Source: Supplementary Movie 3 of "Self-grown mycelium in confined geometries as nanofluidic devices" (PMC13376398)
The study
The authors culture mycelium, the network of thread-like hyphae of a fungus, from several mushroom species in small confined spaces such as channels and gaps. They then freeze-dry the devices and test how ions move through them.

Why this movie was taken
It is one of four time-lapse movies of live mycelium in microchannels, which differ in species, channel shape and growth condition (aerial, submerged or mixed). Here the species is Pholiota adiposa, under submerged conditions (liquid medium). The channel is cylindrical, about 88 µm in diameter and about 1 cm long, moulded in clear PDMS on glass; only part of its length is in view, running left to right. Nutrients and liquid culture were added to a reservoir at one end; which side that is in the view is not stated. Transmitted-light microscope images; no stain or fluorescent marker is mentioned. The printed clock runs from 0.0 to 18.0 hours; the frame interval is not stated. Scale bar 100 µm.

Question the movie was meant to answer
What, if anything, do hyphae do in a liquid-filled microchannel over time: where, in which direction and how fast?

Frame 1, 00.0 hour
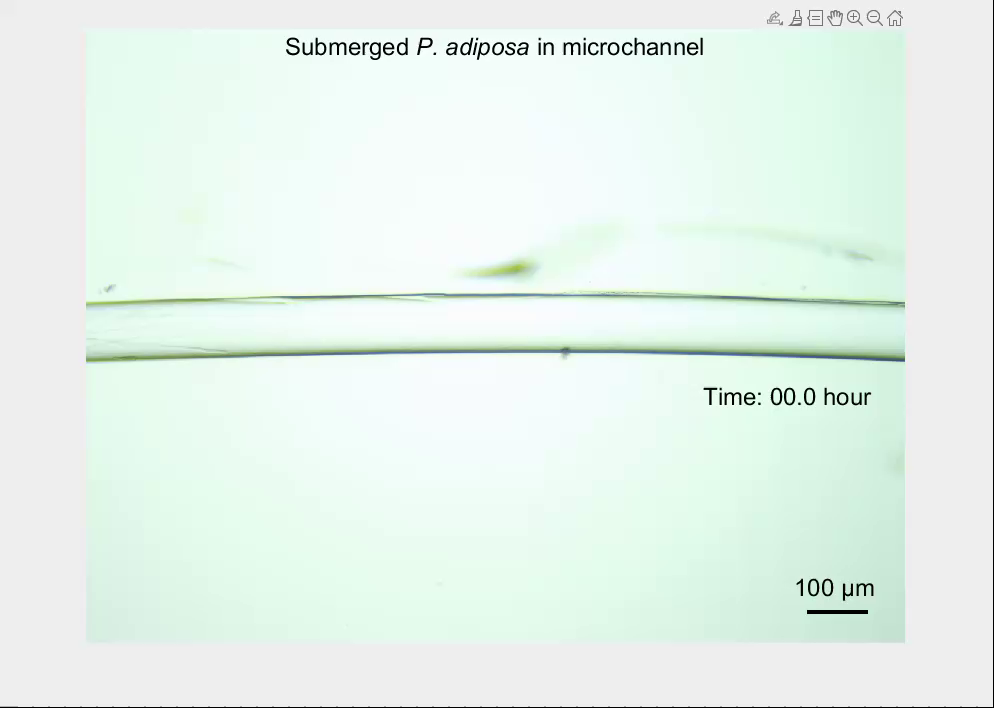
Pholiota adiposa, a wood-rotting mushroom fungus, explores its surroundings with hyphae: walled, tubular filaments that lengthen only at their tips. In filamentous fungi generally, secretory vesicles gather at the apex and deliver membrane and wall-building enzymes, while turgor stretches the soft new wall; behind the tip the wall stiffens. Cytoplasm streaming from older compartments supplies the tip, and branches arise behind it, turning single filaments into a network. Here a liquid-filled tube far wider than any one hypha limits where tips can go but does not force them into single file. Submergence makes nutrients available along the tube but slows oxygen supply, although gas-permeable PDMS probably eases that. The experiment asks whether tips advance, which way and how fast, and whether they follow the wall or the open lumen.

At time zero the fungus seems to have just reached this stretch. A few faint, thin filaments, probably hyphae seen by refraction, run nearly lengthwise from one end of the view, the clearest ending near the wall roughly 230 µm in. Similar lines hug the opposite wall farther along, but there I cannot separate hyphae from the refracting channel edge. The rest of the lumen looks uncolonised. The filaments' layout suggests entry from that end, yet one frame cannot show growth or direction.

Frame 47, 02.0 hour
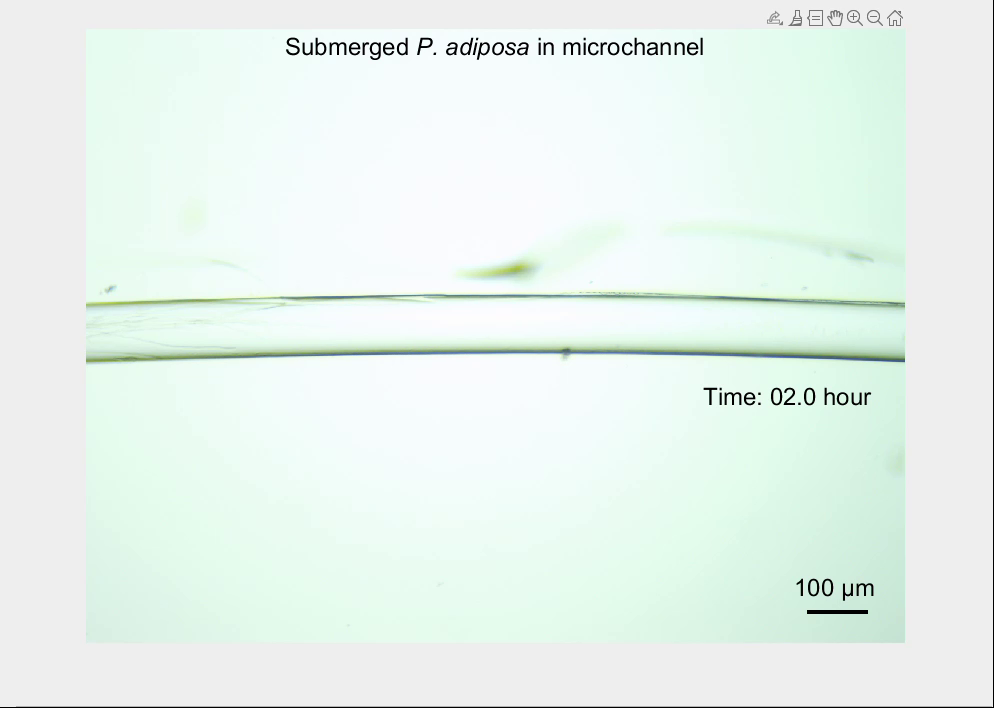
The fungus is now pushing into this stretch: hyphae are extending from the end where they first appeared, which supports the entry side I suggested earlier. The filament seen near the wall at time zero no longer lies in its place by 0.5 h, so it either shifted or went out of focus and cannot be timed. A different hypha approaching the same wall can be: its tip stands at about 160 µm into view at 1.0 h, 200 at 1.5 h and 250 at 2.0 h, roughly 90 µm per hour. More thin filaments cross the lumen beside it, many running lengthwise, some oblique, and the faintest lumen hyphae already reach about 390 to 400 µm. The colony is therefore using the open liquid as well as the wall. Some may be branches and others new tips arriving from outside the view; I cannot trace their origins. A slight focus change between 0.5 and 1.0 h may also have revealed hyphae already present.

Tip extension, fed by cytoplasm from older hyphae, is the likely process underneath. The lines along the opposite wall farther along have not changed, so they are channel edge rather than advancing hyphae. The lumen beyond the front still looks empty.

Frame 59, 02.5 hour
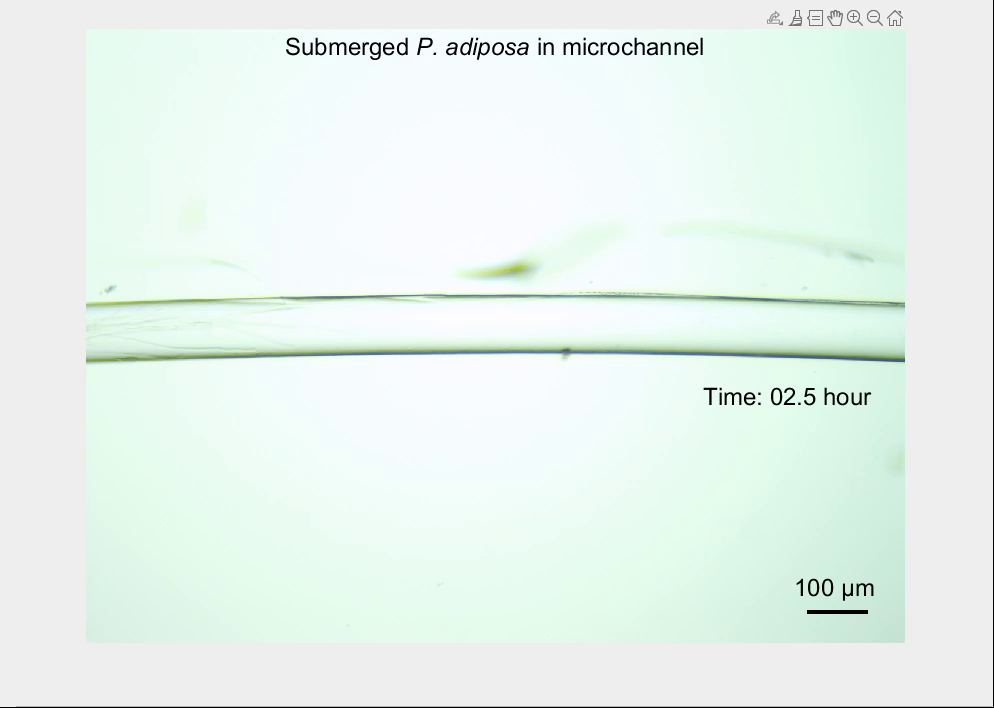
The hyphae keep extending deeper into the liquid-filled channel, and individual tips can now be followed. The hypha running just inside one wall has advanced about 35 µm along the tube, from roughly 250 to 285 µm into view, or about 70 µm per hour. Near the opposite wall, a leading tip has also moved forward, to about 350 µm.

A fine hypha now slants through the lumen ahead of the first, ending about 345 µm in, and a fainter one in mid-lumen can be followed to about 450 µm, so the true front lies well ahead of the easily seen filaments. Several tips thus advance in parallel, both near the walls and in open liquid, without obviously needing wall contact. The older filaments stay largely in place, as expected if growth is confined to apices, probably supplied by cytoplasm streaming from the mycelium behind. Beyond the front, the lumen still appears uncolonised.

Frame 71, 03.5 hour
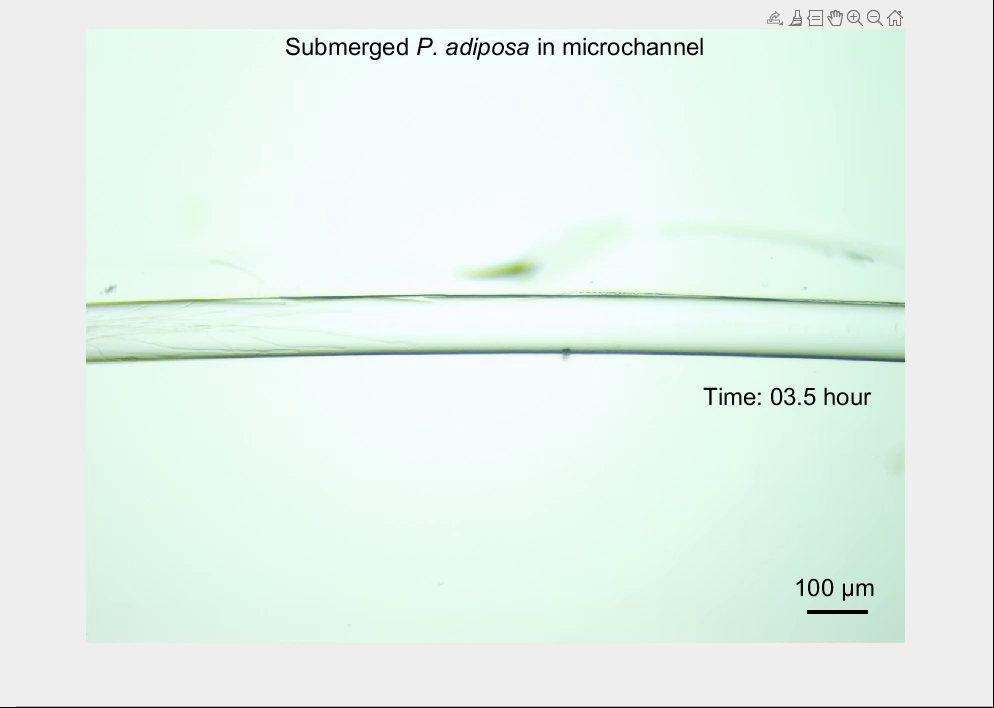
The colony's front keeps moving along the liquid-filled channel, with several tips extending at once. The leading lumen hypha, about 450 µm into view an hour ago, now slants gently toward one wall and ends at roughly 550 µm, an advance of about 90 µm per hour. The second slanting hypha lengthens from about 345 to 430 µm over the same hour, and a hypha on the other side of the lumen reaches about 440 µm. The hyphae near the wall have also lengthened, past their earlier end at about 280 µm. These fine ends are hard to place to better than 10 µm or so, but the separate tips give similar rates.

Behind the front, the filaments look denser and spread across more of the lumen, running obliquely as well as lengthwise. New branches and hyphae arriving from outside the view could both contribute; I see no clear branch point. Growth still runs away from the entry side, probably because each tip keeps its polarity and draws on cytoplasm from older mycelium, while the curved wall deflects tips that meet it. The channel farther ahead shows no clear hyphae.

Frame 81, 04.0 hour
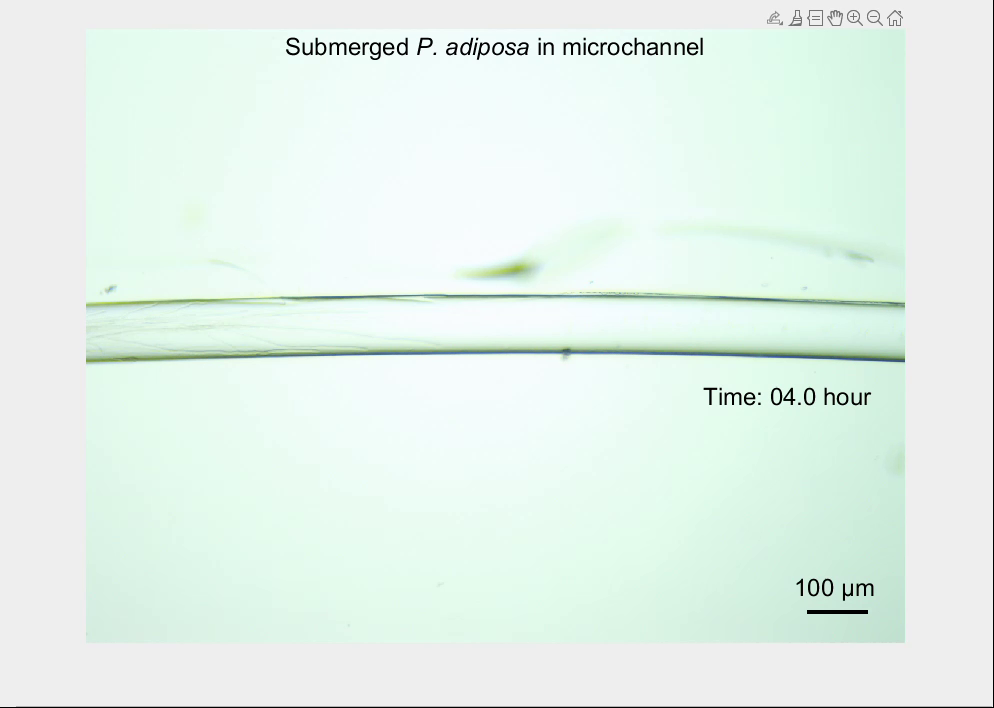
The colony keeps pushing its front down the tube, and one tip is now following the wall. A hypha that slants out of the lumen and then bends to run just inside the wall lengthened from about 430 to roughly 465 µm into view. With one new image each half hour, that is about 75 µm per hour; growth between the two images cannot be seen. The bend fits a stiff, turgid tip meeting a curved surface at a shallow angle and being steered along it, although the frames cannot separate deflection from active contact sensing.

In the open lumen, the leading hypha slants ahead toward the same wall and lengthens from about 550 to 590 µm. Older filaments keep their courses while the set thickens near the entry end, consistent with apical growth plus new hyphae or branches filling in behind. Their supply probably still comes from mycelium outside the view. I see no hyphae clearly growing back.

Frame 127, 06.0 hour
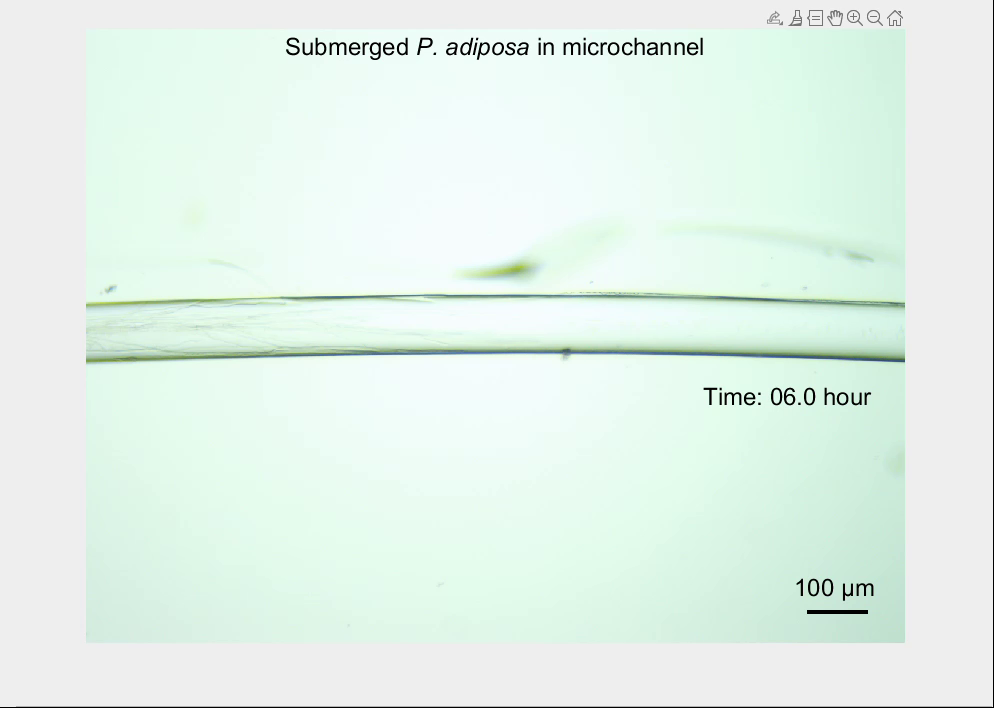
The mycelium is now both thickening and extending: hyphae fill more of the lumen behind the front while fine tips push on. Over these two hours the gradual filling-in is clearest in the first 300 to 400 µm, where lengthwise and oblique filaments now cross and overlap across much of the tube's width. Branching behind the tips and later hyphae from the entry end could both supply them; I still cannot trace a branch point.

Ahead, the lumen hypha that led at 590 µm advances in even steps to about 750 µm, close to 80 µm per hour, so elongation is not slowing. A fainter hypha on the opposite side of the lumen is farther ahead: its end can be placed at roughly 740 µm at 4.5 h, 780 at 5.0 h and 810 at 5.5 h, and probably near 855 at 6.0 h. This one is now the leader. Hyphae along the wall have also lengthened past 600 µm, so wall and open lumen both remain in use.

A denser network probably gives the tips more absorbing surface and more cytoplasm to draw on, though it also consumes oxygen and nutrients. Growth still runs away from the entry end.

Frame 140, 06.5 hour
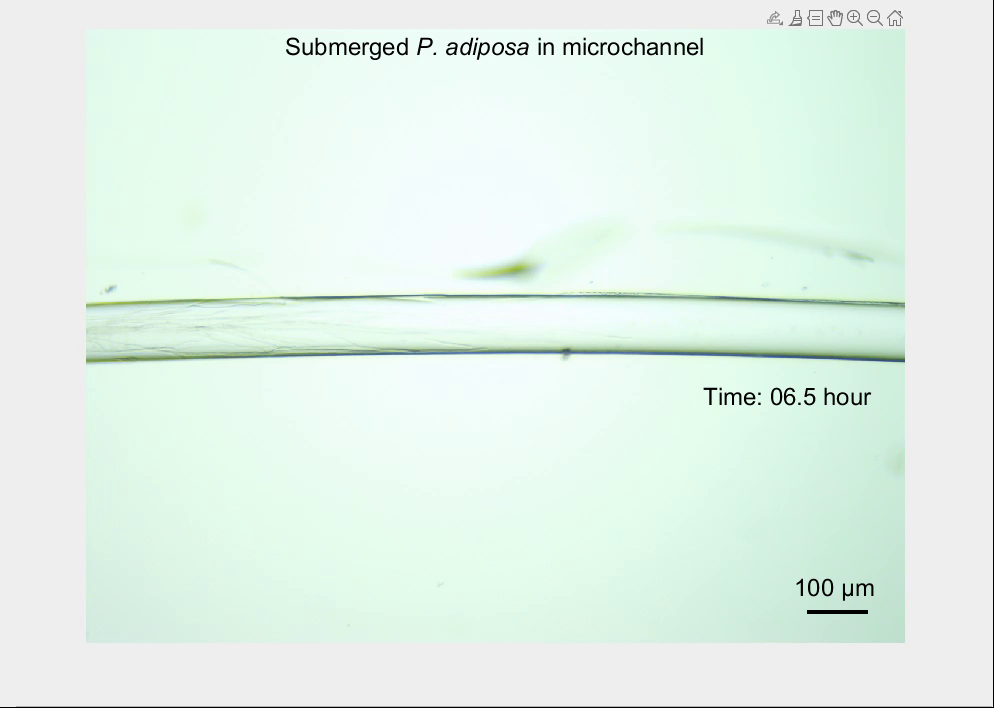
The colony keeps extending its front along both the wall and the open lumen, while the hyphae near the entry end hold their courses. One hypha just inside the wall can now be followed to roughly 665 µm into view, about 40 µm farther than half an hour ago, and a second one slanting toward that wall gains the same length. That is about 80 µm per hour, as before.

In the lumen, the leader becomes much clearer and ends at about 905 µm. Its tip has advanced at a similar pace, but its already-formed length has also moved: an hour ago it lay on the far side of the lumen, and it now crosses the middle and slants toward the wall that the others follow. Tip growth cannot carry old, walled segments sideways, so this free filament probably bent or rolled as it lengthened.

Nearer the entry end the network gains only slightly in density, consistent with elongation confined to apices and slower filling-in behind.

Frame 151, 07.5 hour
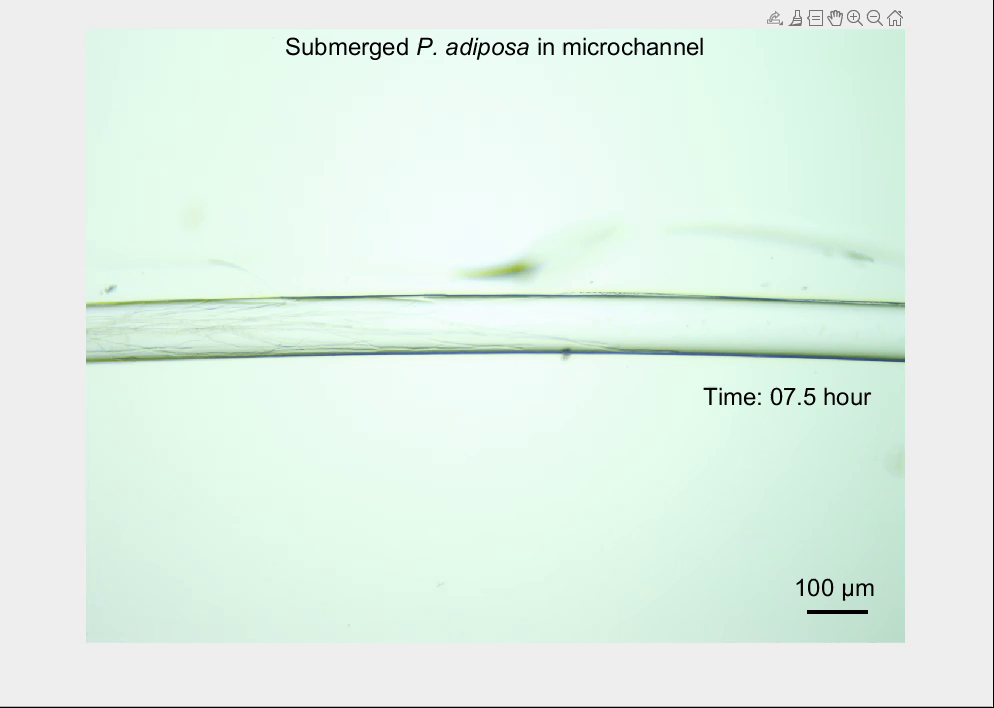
The front is still advancing, and the leading hypha now runs along the channel wall after slanting out of the open lumen. Its end moves from about 905 to 945 µm in the first half hour and to roughly 980 µm by the next, close to 80 µm per hour. In the same first half hour its older length shifts about 20 µm sideways, so that the part near 900 µm, lately in open liquid, now lies at the wall. The steady advance of the end argues for the same hypha, displaced sideways while its free part was unsupported.

The wall contact therefore owes something to movement of the whole filament as well as to the tip's own heading. A turgid tip being steered by the curved wall remains likely once it is there, and active contact sensing remains possible. Behind it, the second lumen hypha slants toward the same wall and reaches about 860 µm, and the network thickens modestly. Growth continues away from the entry end, with few leading hyphae ahead of a denser, slower-filling colony.

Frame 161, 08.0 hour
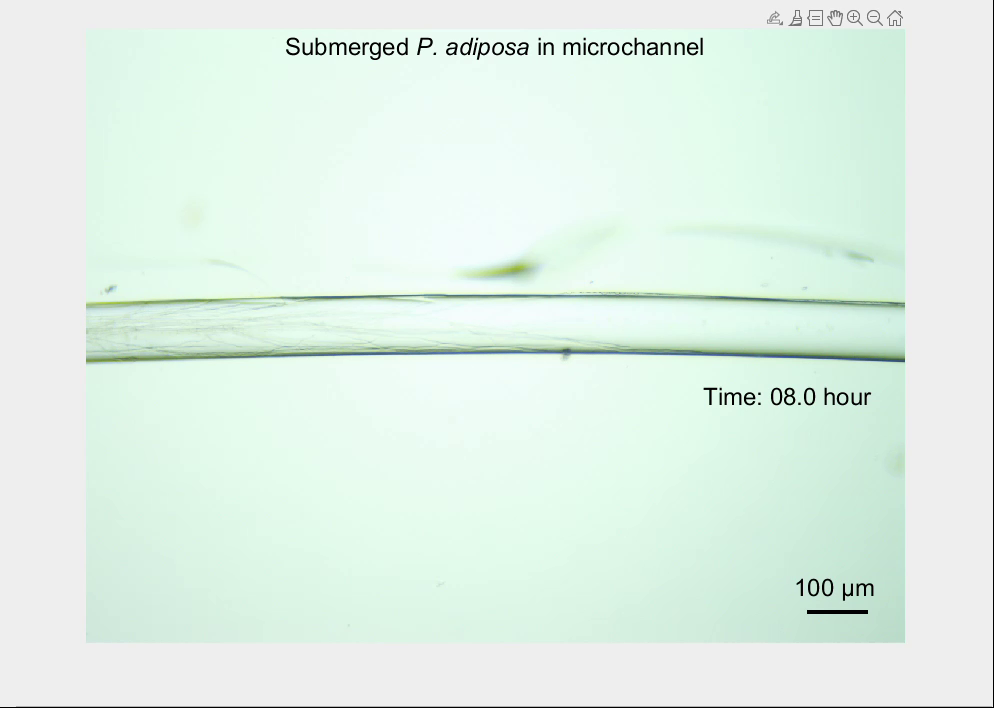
The colony's leading hypha keeps extending along the wall it joined earlier, and it shows no sign of turning back into the open lumen. Its end moves from about 980 to roughly 1,020 µm into view, or about 80 µm per hour. That matches the previous hour, so contact with the wall has not slowed it. In another fungus, Neurospora crassa, hyphae that meet a channel wall at a shallow angle also follow it without losing speed (PMC6613077). Steady elongation implies that vesicle delivery and turgor at the apex are still being sustained, probably by cytoplasm from the compartments behind.

The other fine hyphae slanting toward the same wall keep their shallow courses, and the nearest follower advances from about 860 to 900 µm at the same pace. If they also turn along the wall, passive steering by its curvature would be a sufficient explanation, though touch sensing would remain possible. The older network changes little, so the clearest growth in this interval is at the front. The lumen ahead still shows no clear hyphae.

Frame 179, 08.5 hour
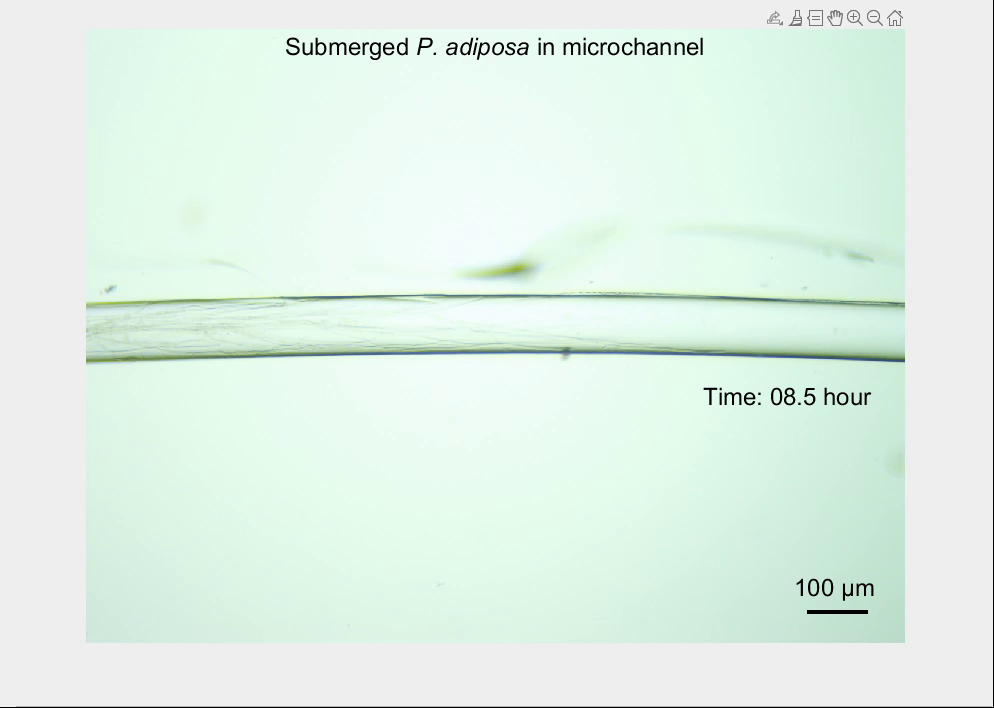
The colony is now thickening behind its front as well as lengthening at the tip, with most of the visible change in the first 500 to 600 µm. Fine hyphae there cross more of the lumen and overlap those already present, while the older filaments largely keep their courses. The added shading is greatest in the first 150 to 300 µm; farther along, a slight change in contrast may exaggerate the gain. This filling-in probably combines branching with later hyphae from the entry end, but I still cannot trace a branch point.

At the front, the leading hypha stays along the wall and its end moves from about 1,020 to roughly 1,060 µm, again close to 80 µm per hour. The follower slanting toward the same wall gains as much, from about 900 to 940 µm. The tips therefore still seem well supplied even as the network behind them grows and presumably consumes more oxygen and nutrients. The open lumen ahead shows no clear hyphae, so a few wall-following tips still lead the colony.

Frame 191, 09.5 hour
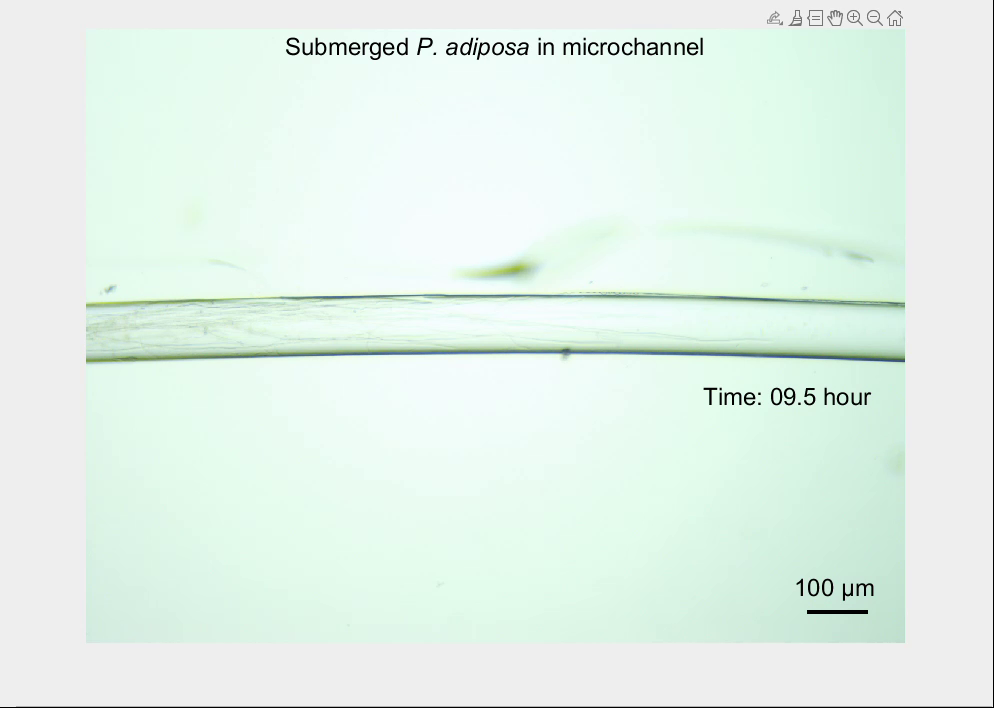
The leading hypha keeps growing down the channel but no longer hugs the wall, as the filament behind its tip has shifted sideways into the lumen. Its end moves from about 1,060 to roughly 1,140 µm into view, in two similar steps of about 40 µm, so elongation holds near 80 µm per hour. Meanwhile the already-formed length drifts some 10 to 20 µm from the wall, and neighbouring filaments that had lain along it shift the same way. The channel edges stay put.

Tip growth cannot move old, walled segments sideways, so this is probably passive bending or rolling around the tube, driven by slight flow or by push from growing hyphae behind. Contact with the wall was therefore loose, without firm attachment. Growth continues at the same rate after the shift, so the tip does not need the wall to elongate. Farther back, near 690 µm, a short filament slants off toward the wall and lengthens from about 710 to 730 µm in the second half hour; it looks like a side branch, slower than the leader. The network nearer the entry gains little clear density.

